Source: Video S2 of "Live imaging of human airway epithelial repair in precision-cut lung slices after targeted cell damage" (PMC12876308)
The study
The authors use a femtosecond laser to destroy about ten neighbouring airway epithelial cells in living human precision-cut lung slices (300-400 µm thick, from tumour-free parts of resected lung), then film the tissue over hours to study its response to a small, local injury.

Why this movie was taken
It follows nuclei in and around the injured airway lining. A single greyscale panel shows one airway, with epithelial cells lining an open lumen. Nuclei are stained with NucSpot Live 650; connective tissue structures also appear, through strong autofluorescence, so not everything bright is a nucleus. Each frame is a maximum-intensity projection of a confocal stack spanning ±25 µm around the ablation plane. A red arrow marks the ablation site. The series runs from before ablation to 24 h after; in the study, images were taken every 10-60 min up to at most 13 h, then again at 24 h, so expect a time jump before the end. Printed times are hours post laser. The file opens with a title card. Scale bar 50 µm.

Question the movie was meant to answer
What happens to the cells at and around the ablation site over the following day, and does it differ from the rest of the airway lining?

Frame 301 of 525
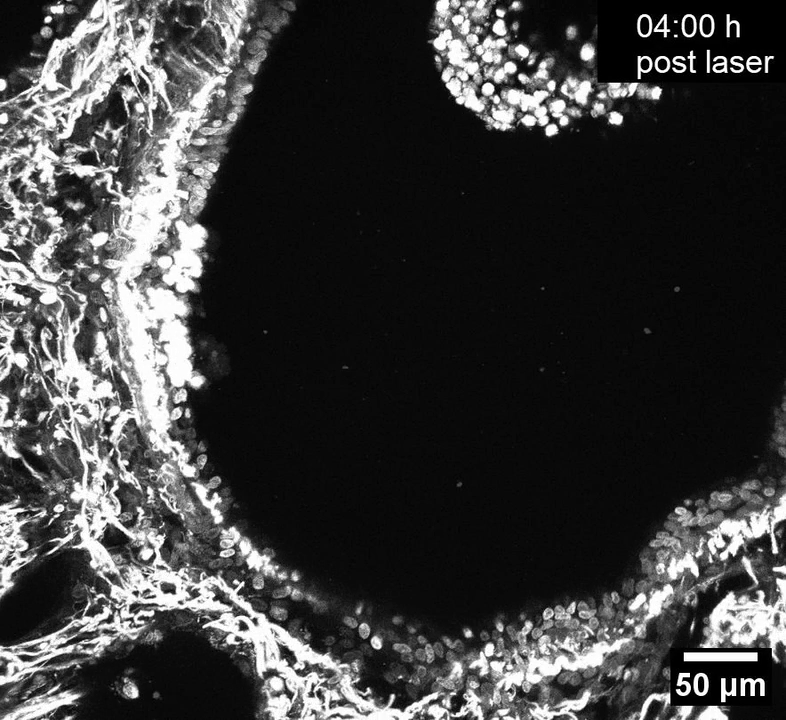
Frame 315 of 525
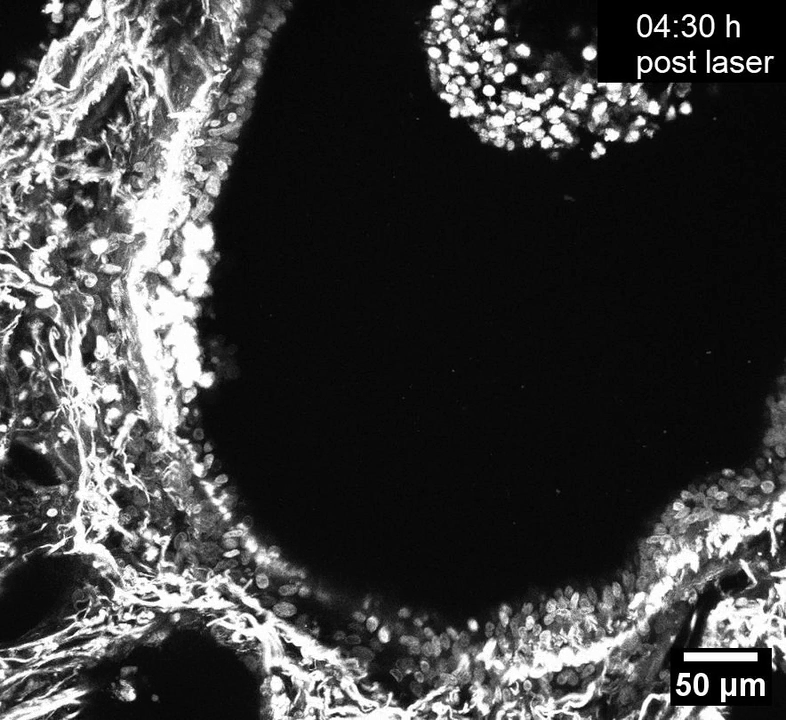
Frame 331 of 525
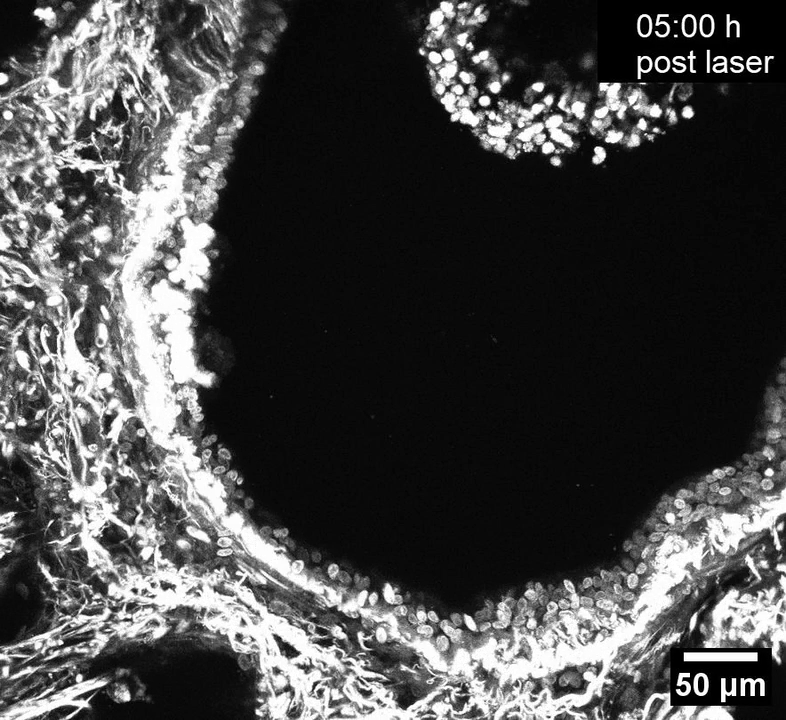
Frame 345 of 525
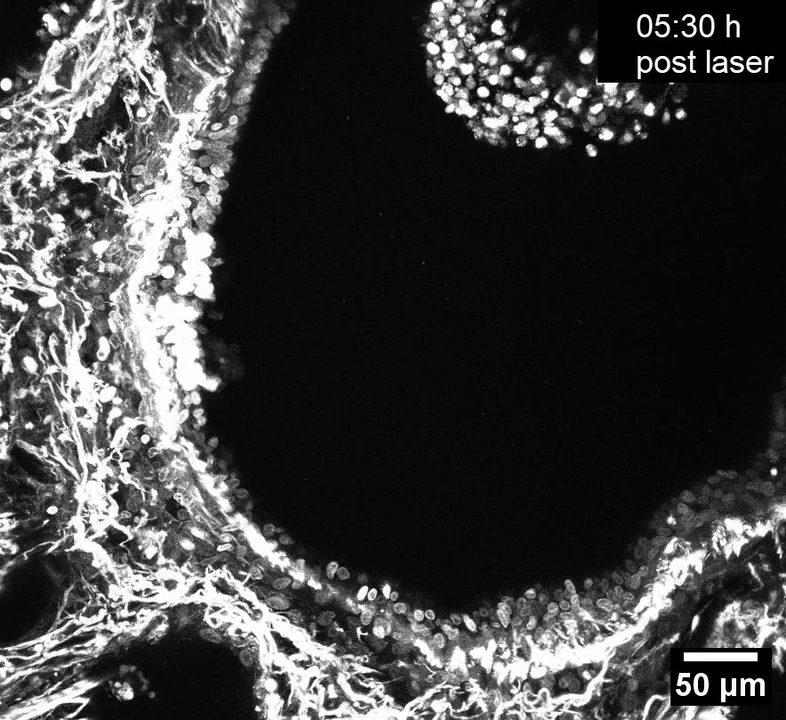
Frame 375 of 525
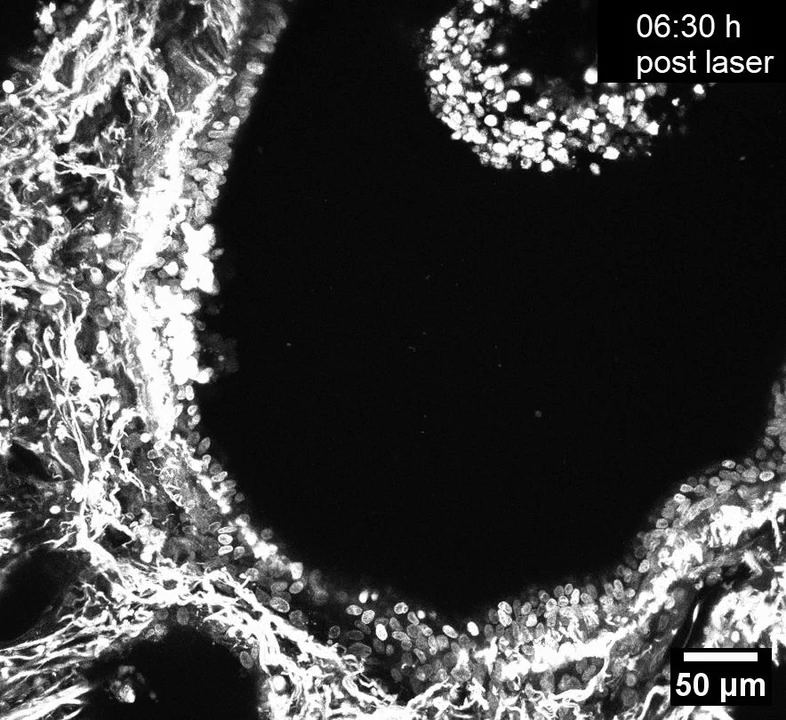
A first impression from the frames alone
The lining appears to cover its base before the corpses leave. Seen: dim, smooth, partly elongated nuclei become visible behind the upper cluster (about five or six at 9 h, roughly ten by 11-13 h) while the corpses are still present, and a dark gap then opens between the two layers. From other work: neighbours extrude single dying cells by sealing beneath them, usually much faster. Inference: here a multi-cell clump is undermined over many hours and may act as a temporary lid. No nucleus can be followed into the pocket, so resident basal cells being uncovered, or a depth shift, could contribute.

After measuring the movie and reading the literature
Living cells appear beneath clinging dead cells
In two of three laser-injured human airways filmed, a layer of apparently living cells could be seen beneath the dead clump while it was still attached, so the lining may be rebuilt underneath before the dead cells are shed, though flattened images cannot prove cells moved in.

What could not be tested comes first. The movies are flattened stacks, so it cannot be proved that cells moved into the space, that they seal it, or that the dead clump acts as a lid.

When a patch of airway lining is killed by laser, its nuclei turn very bright and can be followed as corpses. The first reader saw dim, healthy-looking nuclei between the upper corpse cluster and the fibrous base before the corpses left. This is in the pixels, for one of two clusters. After alignment the pocket shows dark space and no resolvable dim nuclei at 20-70 minutes, a few outlines at 3-5 h, about five or six at 9 h and nine to eleven at 11-13 h. An automatic detector goes from 0 to 1-5, while neighbouring lining goes only from 6-10 to 9-13 at roughly similar brightness. A dark gap then opens as the corpses move towards the lumen.

Several measurements go against a simple reading. Distant lining also gains visible nuclei, up to twofold, so depth drifts. Moving corpses uncover what they hid. In the first ten minutes the corpse edge and grey area were already near their late values, so the trend holds only from 20 minutes on. The lower cluster shows no clear layer.

A second airway, Video S3, supports the order. Green living signal falls to 0.26-0.38 of the flank after the laser, is 0.73-1.04 at ten minutes, 0.56-0.86 at thirty, and 0.88-1.20 at one hour, with the red raft still covering the same columns. Luminal, presumably immune, cells remove the raft later, at about 4-6 h. But green this early favours surviving cells or a plane change as part of the answer, and the layer dims again on the left after about 4:30 h. A third airway, Video S5, could not be read. The control has no raft.

So in two of three airways a living layer is seen under corpses still attached. Re-covering before shedding is the most likely reading; surviving basal cells may be the source. 'Many hours' is not general. Mucus could lift the raft.

The paper describes slow detachment and a dead mass on the apical side, but puts extrusion before gap closure and does not plot the order. The nearest other study opened, the group's organoid paper, reports shedding and invagination within an hour. This is a new human-tissue case of a known kind. The authors' z-stacks at 4 um steps could settle it.

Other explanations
(1) Depth change in the ±25 um projection as main cause: about 20%. For: remote counts rise up to 2-fold; the S3 0 h frame jumps in position (about 5-6 px) and brightness against 10 min. Against: adjacent upper lining changes little while the pocket goes from 0 to several; S3 dips then regrows from 10 min to 1 h while the flank is stable (142-155).
(2) Surviving basal cells uncovered or thickening: about 30% as a main contributor, compatible with the best explanation. For: saturation in the pocket falls; a calcein strip lies under the S3 raft at 10 min. Against: visibly empty pocket (about x 140-165) also fills.
(3) Late nuclear stain uptake: about 10%. Against: neighbouring nuclei are stained at 0-1 h.
(4) Pocket nuclei are immune cells: about 10%. No lineage marker. Against: packed side by side, similar to the layer at 24 h.
(5) Mucus opens the gap or lifts the raft: open. S1 shows a growing WGA cap and arch at the site, but the S1/S2 overlay could not be registered.

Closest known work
Nearest opened: PMC12876308 (source): same movies, reports slow detachment and a dead mass on the apical side. Left as new: the order, with dim nuclei or a calcein layer seen under corpses still attached, in 2 of 3 airways.
PMC10514509 (opened, passages): same group, mouse airway organoids; shedding into the lumen and invagination of neighbours within 1 h, partial repair at 4 h, gap closed later. Same kind of process; differs in species and absence of stroma and immune cells; no persistent raft over a re-formed layer in the passages read.
Abstracts only: PMC8860846 (extrusion without breaking the barrier, the general principle); PMC6925126 (dying cells extruded from wounded fly epithelium); PMC6054609 (laser-ablated intestinal crypts rearrange within about 2 h without division).
Restitution by spreading beneath damaged cells is established background; searches returned no direct live record in human airway besides the source.

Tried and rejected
S1-on-S2 overlay: implausible shifts (60-75 px, or 10-13 px), not used. Onset timing from 3:30-6:30 h: rejected for haze and brightness. S5: debris separates from the lining, nuclei beneath not resolvable. Automatic counts are used only for relative change. S3 bin peaks after about 3 h in the left two bins sit at corpse or luminal-cell depth (rows 379-398), so they are not read as the layer. Tracking nuclei into the pocket not attempted at 10-60 min sampling. S2 holds only about 28 distinct post-laser images, so 525 frames are not independent.

